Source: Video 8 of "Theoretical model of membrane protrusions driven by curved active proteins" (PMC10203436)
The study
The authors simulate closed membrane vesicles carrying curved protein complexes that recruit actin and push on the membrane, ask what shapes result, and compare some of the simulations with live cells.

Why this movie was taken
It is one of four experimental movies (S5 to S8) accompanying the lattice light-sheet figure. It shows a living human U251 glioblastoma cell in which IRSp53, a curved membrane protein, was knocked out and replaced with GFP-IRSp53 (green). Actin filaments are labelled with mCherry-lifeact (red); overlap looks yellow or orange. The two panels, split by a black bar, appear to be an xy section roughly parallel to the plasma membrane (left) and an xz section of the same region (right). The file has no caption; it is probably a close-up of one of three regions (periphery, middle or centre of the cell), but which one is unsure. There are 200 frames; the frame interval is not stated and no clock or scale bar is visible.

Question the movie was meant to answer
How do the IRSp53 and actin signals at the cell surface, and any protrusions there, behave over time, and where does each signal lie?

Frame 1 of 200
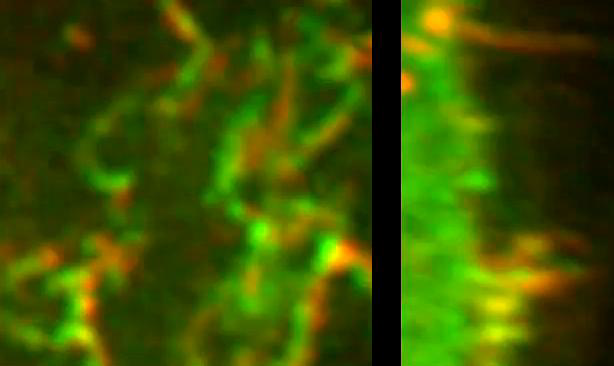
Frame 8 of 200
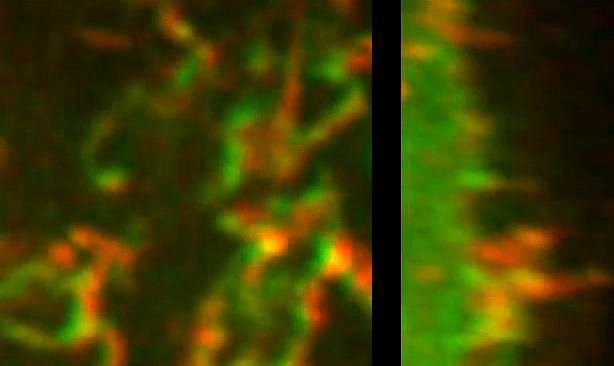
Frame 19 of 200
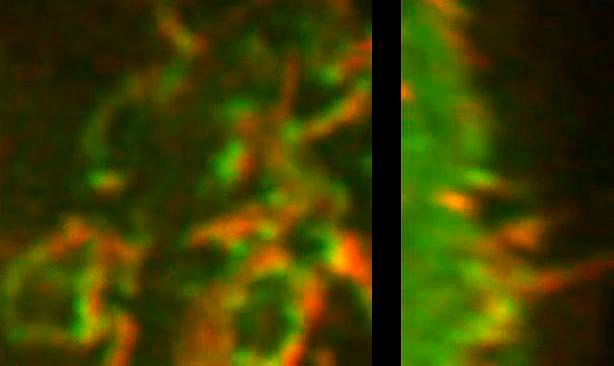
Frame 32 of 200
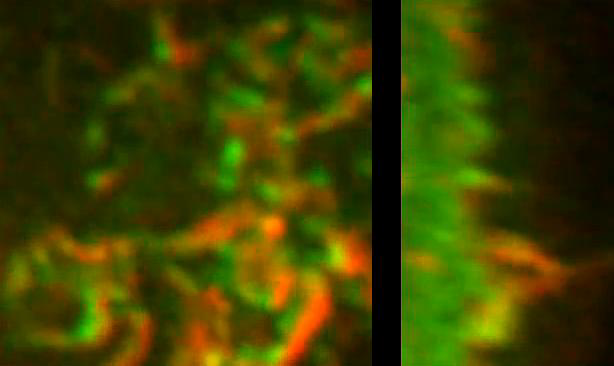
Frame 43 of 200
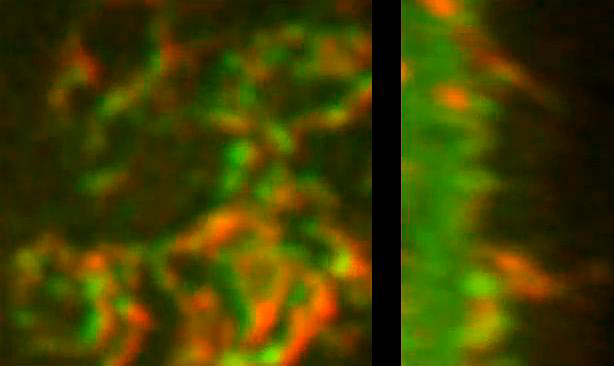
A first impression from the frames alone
IRSp53 tends to change before actin, and the lead shrinks from the margin to the outer shafts. The earlier analysis found IRSp53 changes leading lifeact by about one to two frames in the parallel section. In the side section the lead was about two frames near the margin and under half a frame in outer shafts. A fixed delay between recording the two colours should shift every place equally, so the position dependence hints at a real process. IRSp53 recruiting actin at a curved base, followed by filaments growing outward, would fit (inference). Other explanations are an IRSp53-rich base sliding through the section ahead of its actin-rich shaft, or noisier lag estimates where IRSp53 is dim. Single sites still disagree: frames 2-4, 56-63 and 186-190 fit IRSp53 first, while frames 20-24 and 55-59 brighten together.

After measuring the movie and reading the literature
Membrane-bending protein leads actin only near cell surface
In one region of a living brain-tumour cell's surface, changes in the membrane-bending protein IRSp53 come about one to two movie frames before changes in actin near the cell body, while the two change nearly together further out along the protrusions.

The decisive tests, a membrane dye or IRSp53 mutants in raw volumes, cannot be run here, so cause is untested. All close-ups appear to show one cell.

The cell's upper surface carries folds and finger-like protrusions. IRSp53, a curved membrane protein, is thought to help start them and bring in actin. The first reader proposed that IRSp53 changes before actin, that the lead fades outward, and that this reflects recruitment at the base followed by outward growth.

The lead is there in 3 of 3 close-ups: 1.54 frames [1.26, 1.84] in Movie 8, 1.91 in Movie 7 and 1.07 in Movie 6. In the side view of Movie 8 it falls from about 2 frames near the margin to 1.1, 0.4 and then zero in the shafts. A separate measurement, how far red trails green as structures move sideways, gives 1.6, 1.1, 0.8, then about zero. The gradient is clear by both methods only in Movie 8. Movie 7 falls irregularly and its motion test is weak; Movie 6 falls with overlapping intervals and keeps a lead outside. Half-movies of Movie 8 are noisy, and its outermost zone runs against the trend in the second half.

Simple artefacts explain it poorly. The colours are displaced by about 8 pixels in the parallel view, but green displaced the same way shows no lead. A fixed recording delay would also shift the fast shafts, which show none in Movie 8; Movie 5 granules show the colours recorded nearly together. Added noise does not move the shaft lag. Moderate crosstalk correction keeps the trend, while strong correction makes it unmeasurable.

The interpretation is only partly supported. Rises fit IRSp53 first, whichever colour triggers, in 3 of 3 movies; lingering of actin is weak in Movie 6. Part of the lead is tied to motion: slow blocks in Movie 7 show none, and Movie 6 reverses with direction. Outward growth is not shown: in Movie 8 the one significant base-to-shaft lag is outer-first, although Movie 6 trends outward. Recruitment cannot be separated from geometry, since membrane may simply run ahead of its actin in a moving fold.

The source paper's Figure 9 and Discussion describe protrusion motion and IRSp53 at tips; I found no colour timing. The nearest paper opened, Yang and colleagues, saw actin lag an IRSp53 I-BAR domain in 2.4% of filopodia and move with it in most. What remains new is the fall of the lag with distance from the cell body, for full-length IRSp53 in one region of one cell, which I did not find in five searches.

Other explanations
1. Membrane geometry without recruitment: 30%. Any membrane label might lead because membrane lies in front of its actin. Untested, no dye. For: red trails in proportion to velocity, and slow blocks in Movie 7 show no lead. Against: the lead persists when lateral motion is followed (1.62, 1.30, 1.05).
2. IRSp53-rich base sliding ahead of its shaft through the section: 10%. For: fixed sections cannot exclude movement in depth. Against: margin green does not significantly lead outer red in Movie 8.
3. Colour crosstalk pulling shaft lag to zero: 5%. Granules allow at most about 6% of red into green. 10% unmixing keeps the trend (12.5 poorly fitted, 2.0, 0.7, 0.05, 0.04), but 20% or more makes estimates unstable, so a larger true crosstalk would leave the gradient unmeasured.
4. Fixed recording delay as the whole cause: 2%. Fast shafts in Movie 8 show -0.1 to 0.1 frame while the margin shows 0.8-1.6; Movie 5 granules show slopes of 0.02 and 0.03 frame. Caveat: rough tracking, 1545 of 3074 points kept. Movie 6 keeps a lead in its outer zone.
5. Misregistration plus drift: 1-2%. The offset is real; the fake-red control gives about zero or slightly negative.
6. Noisier estimates where a colour is dim: 1-2%. Shafts are better correlated than the margin (0.49-0.64 against 0.32); added noise up to 3x leaves shaft lag near zero.

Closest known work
PMC2682576 (Yang 2009; passages opened) is nearest: GFP-I-BAR of IRSp53 with mCherry-actin in B16F1 cells. Actin transiently lagged the advancing I-BAR signal in 2.4% of filopodia; in most, the two were indistinguishable. Same: membrane protein ahead with actin catching up, and synchronous shafts. What is left as new: full-length IRSp53, dorsal folds, and a lag that falls with distance from the cell body.
PMC6385187 (Sudhaharan 2019; passages opened): full-length IRSp53 lies 150-200 nm from F-actin, and IRSp53 partners act at different stages of filopodial life. No IRSp53-actin lag gradient in the passages read.
PMC11082164 and PMC3140970 (openings only) concern IRSp53 networks in filopodia; PMC8042924 (opening only) is lattice light-sheet imaging of dorsal ruffles. Not opened further.

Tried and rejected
A plain cross-correlation peak hides the lead (0.0-0.3 frames). Two scripts returned nothing and were rerun smaller. Unmixing by 20-35% is unstable. Granules in the Movie 8 side section were too faint in green to time well. Base-to-shaft propagation was not resolved. No lag in seconds is given, because the close-ups carry no clock.

